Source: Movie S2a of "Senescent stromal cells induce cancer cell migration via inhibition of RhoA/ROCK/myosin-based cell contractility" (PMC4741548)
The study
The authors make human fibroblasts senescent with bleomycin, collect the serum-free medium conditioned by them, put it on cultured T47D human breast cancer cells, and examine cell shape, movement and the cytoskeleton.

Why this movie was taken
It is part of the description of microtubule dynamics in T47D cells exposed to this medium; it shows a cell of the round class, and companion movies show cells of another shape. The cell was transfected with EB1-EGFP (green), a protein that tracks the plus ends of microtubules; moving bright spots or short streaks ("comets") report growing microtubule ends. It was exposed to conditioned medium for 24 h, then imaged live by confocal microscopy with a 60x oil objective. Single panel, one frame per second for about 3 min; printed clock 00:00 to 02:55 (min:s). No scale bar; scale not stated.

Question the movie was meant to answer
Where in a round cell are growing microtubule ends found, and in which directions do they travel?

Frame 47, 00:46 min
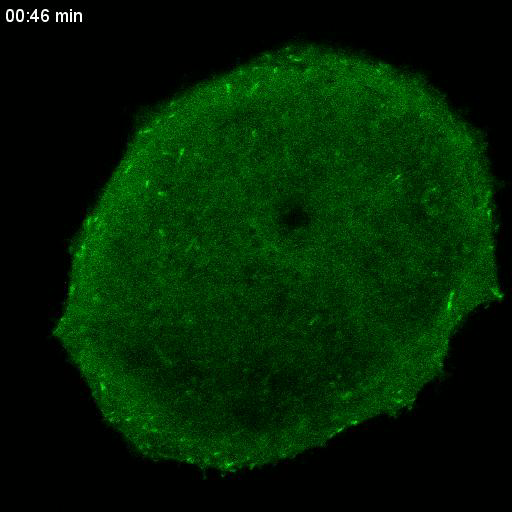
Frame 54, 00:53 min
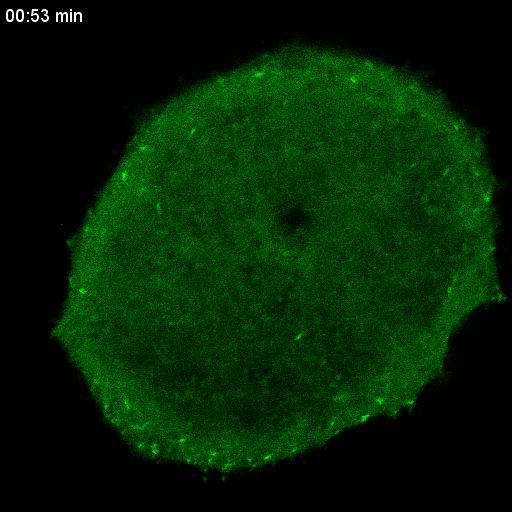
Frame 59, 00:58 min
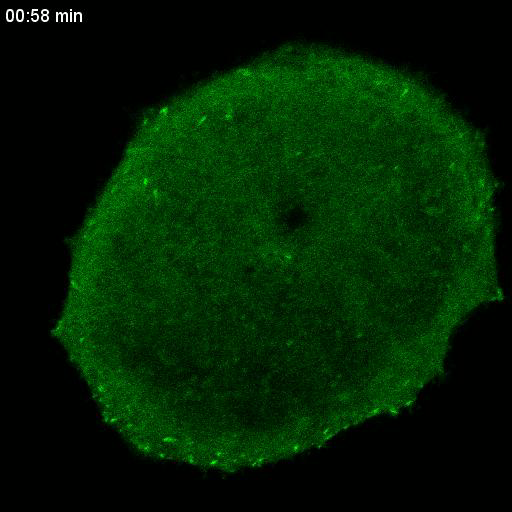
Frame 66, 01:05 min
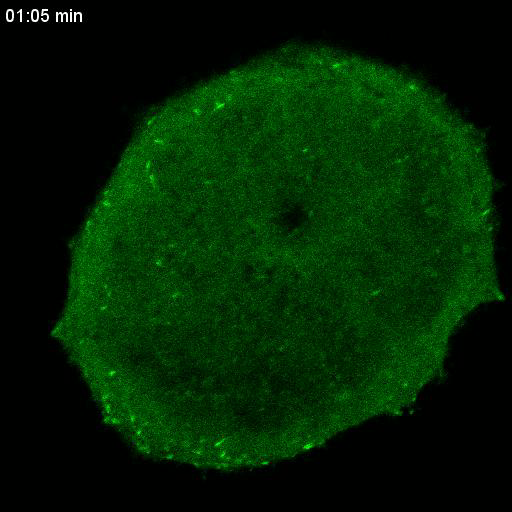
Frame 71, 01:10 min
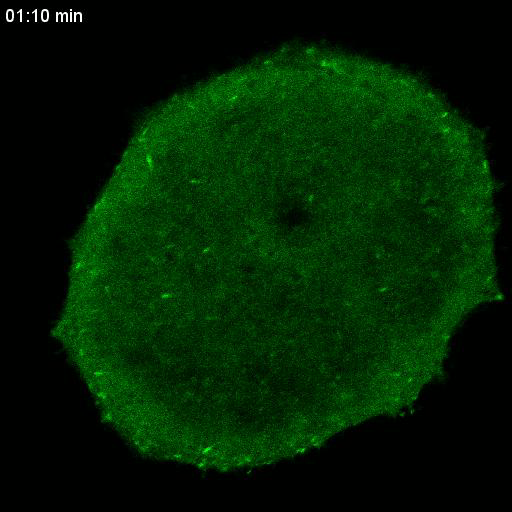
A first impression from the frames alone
Long-lived microtubule ends curve smoothly into parallel with the cell edge, and the curve starts well before they reach it. Note 13 reads the 01:33-01:49 turn as redirection near the cortex. When the same EB1 comet is followed across the sheets from about 01:05, its path is nearly straight left at first. It then tilts downward a little more in almost every interval until it runs beside the left margin, with no sharp corner and no clear slowing at the turn. A second comet appears to trace the mirror arc from about 00:45 to 01:15: it climbs, then bends progressively to the right under the upper-left margin while still clearly inside the edge. The two bend in opposite senses, each toward alignment with its nearest margin. This weakens simple collision with the cortex. It suggests guidance by existing curved microtubules or actin arcs, or polymers already bent by confinement or flow. The second track passes a crossing at about 01:03, so its identity there is less secure.

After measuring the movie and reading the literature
Two microtubule ends arc alongside the cell edge
In one round breast cancer cell, two growing microtubule ends each follow a smooth, nearly circular path that begins several micrometres inside the cell and ends running beside its edge, but the other comets that start well inside turn toward or away from the edge direction about equally often, so this is two examples and not a rule.

What could not be tested comes first: there is one round cell, no tubulin or actin label alongside EB1, and the two companion cells are too narrow. The cause of the curves is therefore inference.

What is seen is secure. Each of the two ends is one growing microtubule, not a splice; along each arc the kymograph is a single unbroken line, and B passes the doubtful crossing without a jump. Both paths are almost perfect circle segments (radius 117 and 109 px, residual under 0.8 px). A turns 74 degrees while its distance to the margin falls from 80 to 24 px, about 8 to 2.6 um if the Fig 2i bar applies. B turns about 45 degrees between 53 and 27 px, but it started nearly parallel to the left margin and partly just follows the outline round, so only A cleanly goes from radial to tangential.

The first reader is right that these two turns did not begin with the tip hitting the cortex. Guidance by an existing filament has little support: no other comet used A's route in three minutes and one partly used B's. It is not excluded.

Early turning is not shown to be a rule. Of the curved comets that start more than 40 px inside, excluding A, B and one bad join, 8 of 15 turn toward the edge tangent, which is chance. Very near the margin the bias is clear, 20 of 26, or 13 of 15 smooth ones, as contact or crowding at the cortex would give. One comet in A's quarter stayed straight, and another ran almost head-on into the lower edge.

Is random bending enough? Using all interior tracks, a turn as large as A's is a 1-4% event; leaving out A, B and the bad join it is about 0.3%, and B 3-4%. Both arcs are also rounder than a random walk. They were picked by eye and are among the three longest of 33 tracks, so I still favour ordinary bending in the cell interior, but only at about 50%, with steering by the curved cell shell next at 30%.

The paper does not describe comet curvature; its 10-second overlays are too short, though its fixed round cell in Fig 2m shows curved microtubules. Published work shows microtubules in circular fibroblasts passing from radial to edge-parallel without needing actin or vimentin, and bends forming at freely growing tips. What is left is a clean live example, two comets in one cell.

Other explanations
1. Early steering or elastic bending by the cell's curved inner shell and cortex, about 30%. For: the improbability above; near the margin (track centre under 20 px) curved outward comets turn toward the tangent in 20 of 26 (p 0.009), 13 of 15 for smooth ones (p 0.007; neither A nor B is among them; several bins tested, uncorrected). Against: at 20-40 px, 5 of 8 (p 0.73); over 40 px, 7 of 9 (p 0.18), 4 of 6 without A, B, 98. A and B end inside the bright rim, just inward of its intensity peak at 17-21 px, so no boundary structure is identified.
2. Guidance along an existing microtubule or actin arc, about 13%. Against: no other comet travelled along A in 176 frames; mean image shows no ridge on either arc. For: one later partial follower on B (frames 164-176, 23-44 px along), against a rotated-arc mean of 0.16 (57 of 400 arcs had one, 3 had two), so weak. EB1 barely marks stable filaments: not excluded.
3. Filament transport or flow bending the path during growth, about 7%: needs marks on the lattice; cannot be run.
4. Tip collision with the cortex: rejected for A and B as the start of the turn (80 px and 53 px from the margin).
5. Stitched tracks or drift: rejected for A and B.

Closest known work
Nearest: PMC11697242, opened: fixed circular mouse fibroblasts; microtubules radial inside and parallel to the edge at the rim, independent of actin and vimentin. Same: radial-to-tangential arrangement in round cells. Left as new: two growing ends seen making that turn live, in a T47D cell, without contact.
PMC4790857, opened: LLC-PK1; bends form with freely polymerising tips away from boundaries; wavy tip growth cited; dynein and pinning. Differs: local buckles, labelled lattice, no edge alignment.
PMC6698575, opened: 3T3 EB3 tracks mainly straight or slightly curled; free microtubules nearly perpendicular to the cell radius. Differs: no curvature against distance to edge.
PMC4657045, PMC3187798: abstracts only; microtubule buckling mechanics.

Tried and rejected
Trackers in checks broke A and B and are not used. The call-11 tracker recovered both, but ran A past frame 117 onto other signal, so A was cut there. Track 98 (97 deg by circle fit) looks like a wrong join and is removed in the stricter counts. Other automatic tracks were not all checked by eye. My first argument that random bending easily explains both arcs was weakened by its circularity: removing A, B and 98 makes A about a 0.3% path. Track 145 is trusted only to frame 150. Path reuse: none on A, one partial on B. Literature: 10 queries, open papers only.

